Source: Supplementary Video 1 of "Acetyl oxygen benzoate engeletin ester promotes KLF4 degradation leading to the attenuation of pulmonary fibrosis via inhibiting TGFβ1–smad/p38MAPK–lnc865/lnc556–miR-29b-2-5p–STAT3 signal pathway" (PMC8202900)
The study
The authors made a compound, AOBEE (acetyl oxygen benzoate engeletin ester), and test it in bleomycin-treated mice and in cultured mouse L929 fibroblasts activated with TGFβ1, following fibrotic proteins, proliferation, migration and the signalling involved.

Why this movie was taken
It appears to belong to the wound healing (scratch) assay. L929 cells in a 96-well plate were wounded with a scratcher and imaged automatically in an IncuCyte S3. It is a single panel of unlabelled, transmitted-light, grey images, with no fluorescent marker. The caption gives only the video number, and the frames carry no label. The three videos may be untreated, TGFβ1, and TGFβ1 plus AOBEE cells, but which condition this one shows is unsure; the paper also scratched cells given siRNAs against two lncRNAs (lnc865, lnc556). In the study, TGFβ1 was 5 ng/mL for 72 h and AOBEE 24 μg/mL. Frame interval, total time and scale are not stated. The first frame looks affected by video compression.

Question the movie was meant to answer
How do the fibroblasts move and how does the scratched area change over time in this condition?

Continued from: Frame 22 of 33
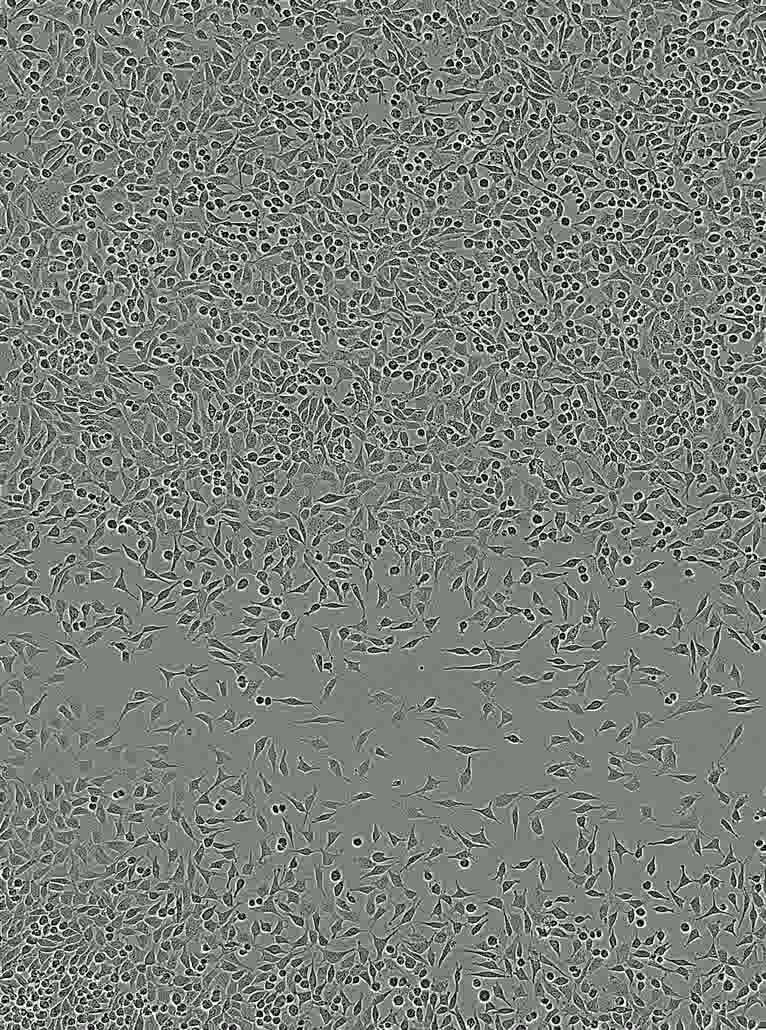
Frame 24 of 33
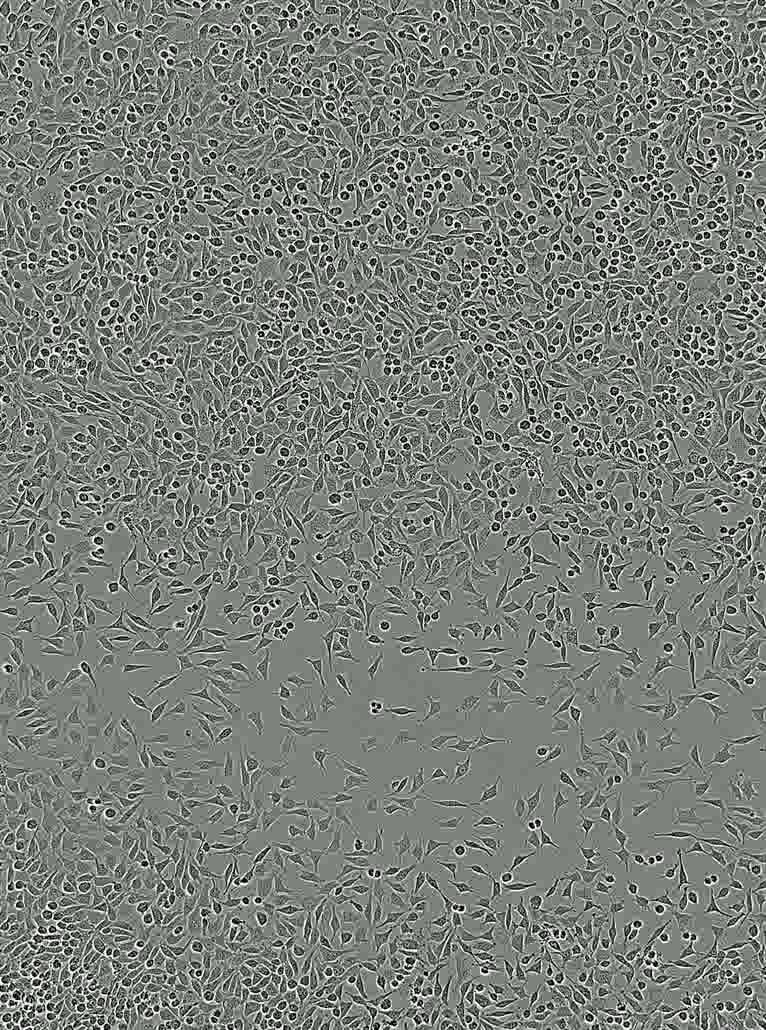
The fibroblasts now bridge one flank of the wound with a loose network of spread cells, while the central pocket remains sparse. Doublets that lay in that flank have given way to flat or tapered cells, so daughters respreading there probably add to the incoming migrants.

Compact groups have become larger and more common in the crowded layer, one now holding about eight to ten round cells. A similar group has appeared at the upper front, where free plastic lies close by. This weakens my suggestion that crowding alone keeps daughters compact: successive divisions of related cells, with slow respreading or strong mutual contact, could build such groups, although cells gathering together or weak attachment remain possible.

Two bubbly, granular bodies in the crowded layer hold nearly the same positions throughout this interval. One, toward the wound side of the layer, has occupied that site since frame 2, so it is probably an old remnant or a long-lived granular cell and reports no loss during closure. The other is the tight group that looked bubbly at frame 20, where heaped round cells remain the simpler reading. Cell death may still occur, but these bodies do not show it.

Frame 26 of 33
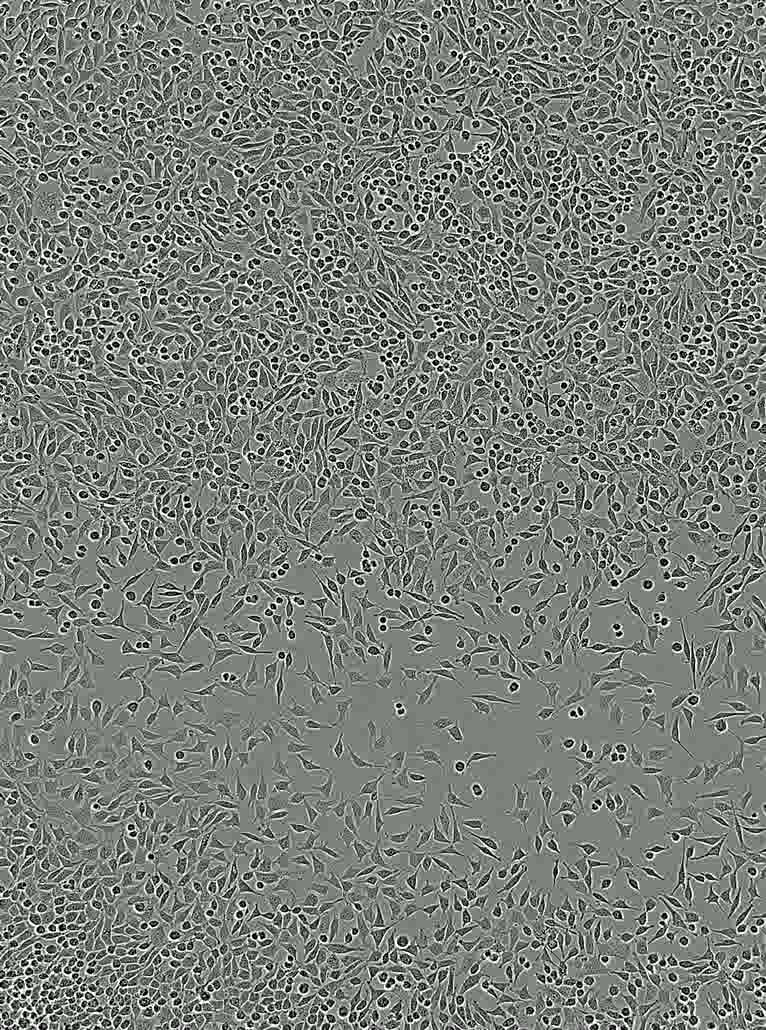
The fibroblasts add a fresh, staggered round of divisions inside the wound while crawling cells shrink its central pocket. New round cells and tight doublets appear among the pioneers, mostly where spread cells lay two frames earlier. A round cell that sat there at frame 24 is no longer present, probably because it divided or respread. One flank is now bridged by an evenly scattered network, but part of the central pocket stays bare.

The compact group at the upper front has loosened into separate round and tapered cells, whereas at least two groups in the crowded layer keep their positions and stay rounded throughout. I gave crowding too little weight at frame 24: free plastic seems to let such groups disperse, while neighbours probably limit respreading, although weaker attachment or stress there remains possible.

The two bubbly bodies persist in the crowded layer. One now resolves into a rosette of small, bright-rimmed bodies, which could be heaped round cells or a fragmenting cell; the other stays at its long-held site and says nothing about new death.

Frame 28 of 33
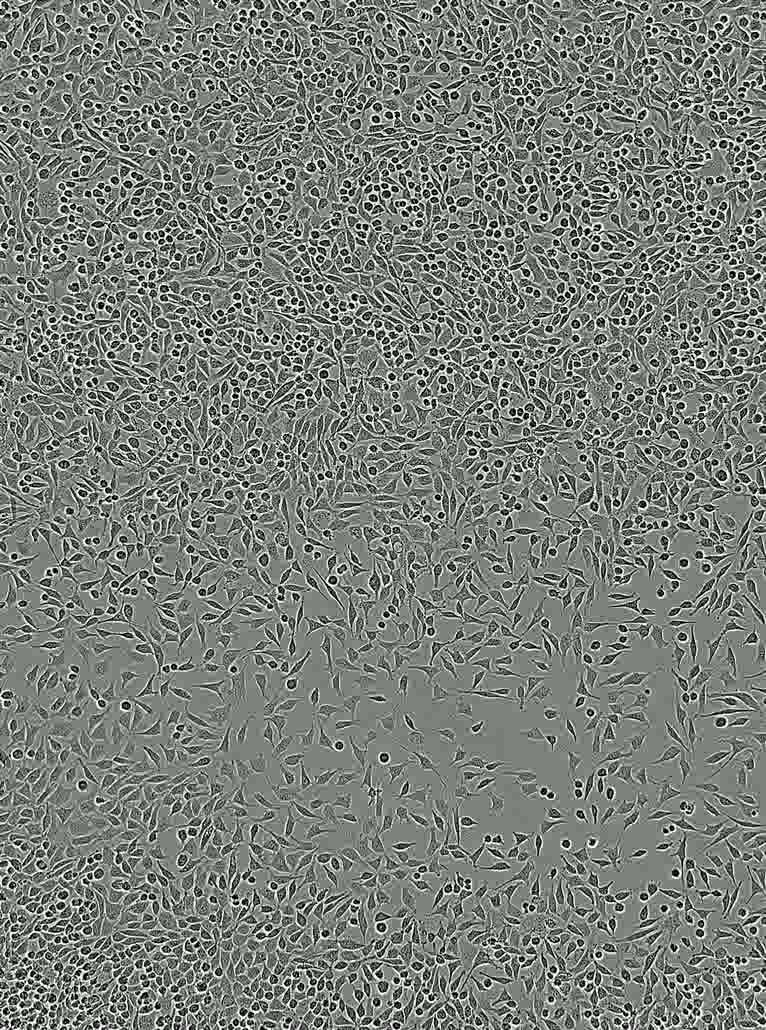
The fibroblasts finish much of the latest round of division in the wound, and the daughters help shrink the central pocket. The tight doublet at its edge and the small compact group on one flank have given way to flat or tapered cells, while new round cells and doublets appear nearer the opposite population. This again fits prompt respreading on free plastic, with divisions still staggered. The remaining pocket is bordered by spindle and triangular cells pointing in many directions, so closure still looks like dispersal rather than a march.

In the crowded layer, several bare patches have narrowed or filled as cells spread or moved in, so the layer is becoming more tightly packed even as it feeds the wound. Compact groups remain numerous, but they change in shape and membership; I would not treat them as permanently rounded. Growth therefore probably replaces cells leaving for the gap. At least one granular body persists, but it does not establish ongoing death.

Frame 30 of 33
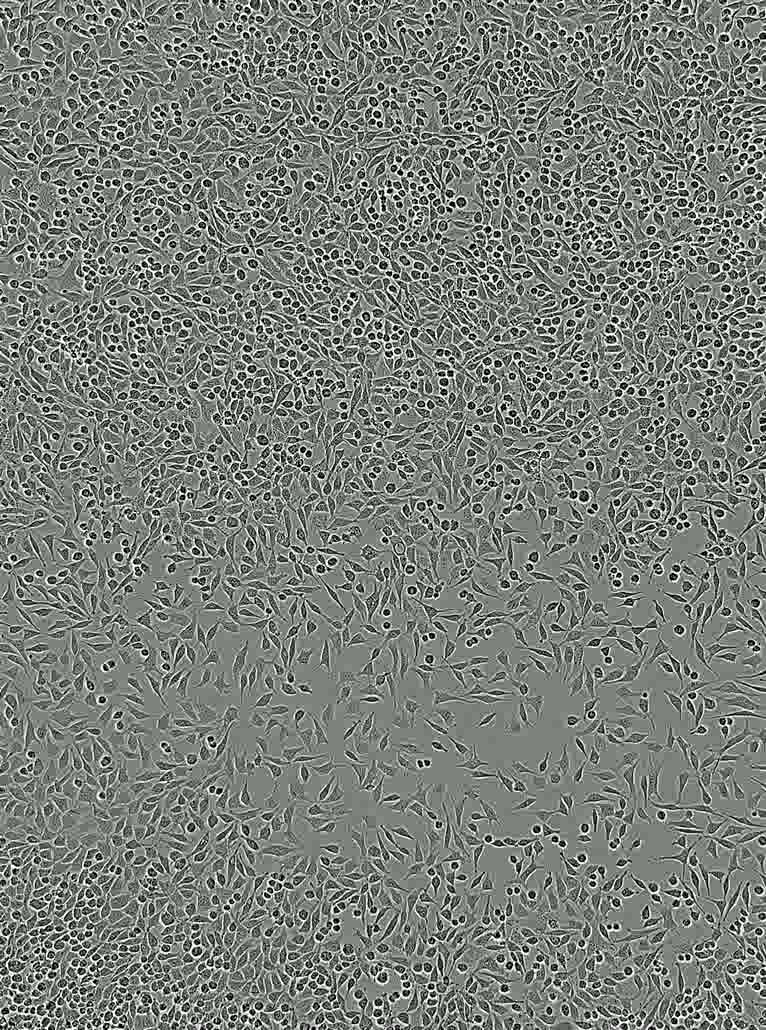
The fibroblasts keep closing the wound, slowly now, through dispersed crawling and continued division. Spread spindle and triangular cells now occupy more of the central pocket on one flank, leaving a smaller bare area between the interlocked populations. A tight doublet lies near where a single round cell sat in that pocket at frame 28. It is probably that cell's daughters, although the displacement leaves the identity uncertain. Nearer the opposite population, round cells and doublets form a loose line among spread cells, so cycling there is still staggered.

The crowded layer packs more tightly as some of its remaining bare patches narrow. Round cells stay numerous there, probably mixing mitotic cells with daughters that have too little free substrate to flatten quickly. Several granular or bubbly bodies, a few with bright fragments, lie at different sites. Similar ones were present at frame 28, partly elsewhere, and most sit within tight groups of round cells, so heaped cells explain them as well as scattered death does. Growth evidently exceeds any loss.

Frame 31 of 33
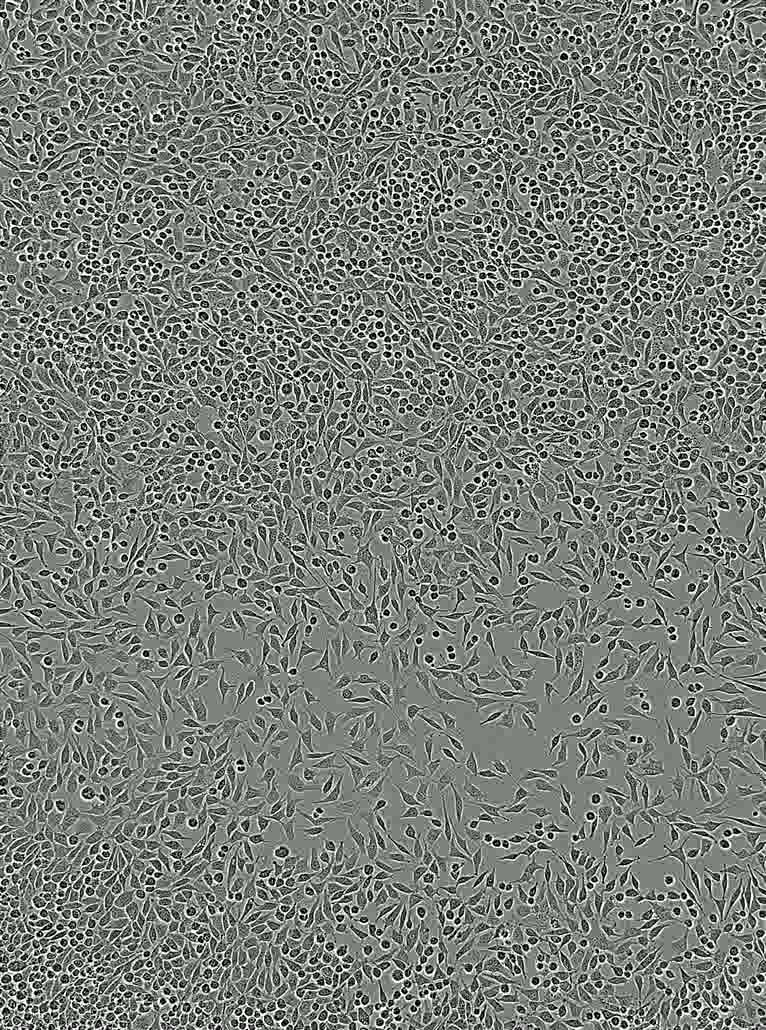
The fibroblasts close little more of the wound in this short interval, and most of the change is turnover of cell shape. The tight doublet in the central pocket is gone and flat or tapered cells lie around its position, so its daughters have probably respread, although crawling neighbours make their identity uncertain. Other doublets and the loose line of compact cells near the opposite population show that cells are still rounding there. The pocket remains partly bare, bordered by spindle cells in mixed orientations.

At the upper front, one unusually large round cell keeps its place beside a smaller one instead of splitting or flattening. It may be in a slow or stalled mitosis, or enlarged and poorly attached, so lingering roundness is not confined to the crowded layer.

Within that layer, compact groups persist and at least one granular body holds its position, while others are harder to match. Persistence fits dead remnants, but gives no rate of death.

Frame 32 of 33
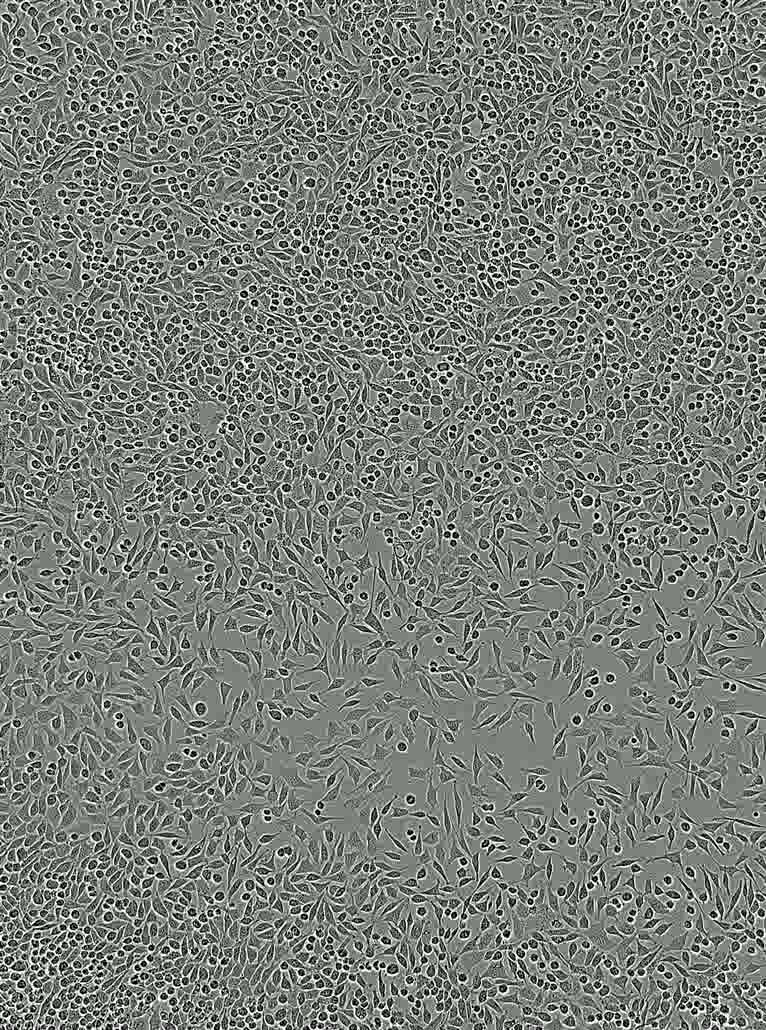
The fibroblasts move a little farther into the central pocket, mostly as separate cells. Spindle and triangular cells now dot what was its largest bare area, with no shared orientation, so the two populations are joined by a loose network and still not by a continuous layer. Near the opposite population, the loose line of compact cells has largely given way to flat or tapered ones, probably because daughters respread. A very large round cell now stands out among spread cells on the bridged flank, where none was evident before. It probably reflects mitotic entry, although no division is visible yet.

The large round cell at the upper front is still there beside its smaller neighbour, neither split nor flattened. It was a broad, spread cell at frame 28 and has been round since frame 29, while an ordinary round cell next to it became a doublet and its two halves moved apart. That contrast favours a slow or stalled mitosis, perhaps in a polyploid cell, although poor attachment remains possible.

In the crowded layer, cells rearrange, but large rounded groups persist. One round cell stays compact beside a small bare patch, so free plastic next to a cell does not guarantee prompt spreading.

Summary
L929 fibroblasts close this scratch by loosening from two facing margins, crawling as individuals and dividing both behind and inside the wound. Only frame numbers give time. After a short lag, probably spent building polarity and adhesions, cells scattered ahead of both fronts by frames 6–12, while the dense limit of the upper layer moved much less. One isolated survivor rounded, paired and respread by frame 10, which fits mitosis. Pioneers from the two populations interlocked at about frames 19–20, and the same round-doublet-spread sequence recurred among them, so daughters helped fill the gap. By frames 24–26 one flank was bridged by a loose network, and by frame 32 scattered cells occupied most of the former wound, at lower density than the layers behind. Meanwhile the upper layer packed more tightly, its countable cell bodies roughly doubling between frames 3 and 32 (image contrast also rose, so this is approximate), and compact round cells became many. Growth therefore more than replaced cells leaving for the gap. A granular body in the layer was already there at frame 2, and other bubbly bodies mostly lie in tight groups of round cells, so cell death is possible but not shown.

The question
The movie answers this partly. The fibroblasts move as weakly linked, frequently turning individuals, not as a coordinated sheet, and the bare area shrinks from both sides: an empty band about a third of the field high, or some ten cell lengths, at frame 2; still open at frame 12; down to about a cell length at its narrowest at frame 16; interlocked fronts at frame 20; a central pocket at frame 26; and a sparse but populated zone at frame 32. Closure is advanced but not confluent. Speed cannot be given without interval and scale, and division is not separated from migration. Frame 1 is unusable for area because compression erased cells. The paper's other two videos are unlabelled too. Cells cover at least half of every level of the gap by about frame 22 here, frame 16 in Video 3 and frame 30 in Video 2. But the wells start unequally: Video 3 has the densest layer and more cells left in its gap, and Video 2 the sparsest layer. Closure follows starting density, so no effect of TGFβ1, AOBEE or siRNA can be inferred.

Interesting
1. Daughters in open space usually respread promptly, whereas many cells in the crowded layer stay in compact round groups. Video 3's denser layer is richer in round cells and Video 2's sparser one poorer, which links rounding to crowding. Crowding may limit adhesion, or these may be clones that adhere poorly. The contrast is fairly clear, though with exceptions; the cause is uncertain. Plating at several densities on plastic and fibronectin, with a nuclear marker for tracking, would test it.

2. Cells divide inside the gap, so closure may overstate migration. I am confident that division occurs, but not of its share. Repeating the assay with mitomycin C or a cell-cycle reporter, alongside single-cell tracking and matched starting density, would measure it.

3. One very large cell at the upper front was spread at frame 28, rounded by frame 29 and stayed round to the end, while an ordinary neighbour rounded, paired and separated. It fits a delayed mitosis or a polyploid cell, though poor attachment is possible; another large round cell appears at frame 32 and could not be followed. DNA and tubulin labels would distinguish these, and a caspase reporter would show whether any of the granular bodies are dying cells.

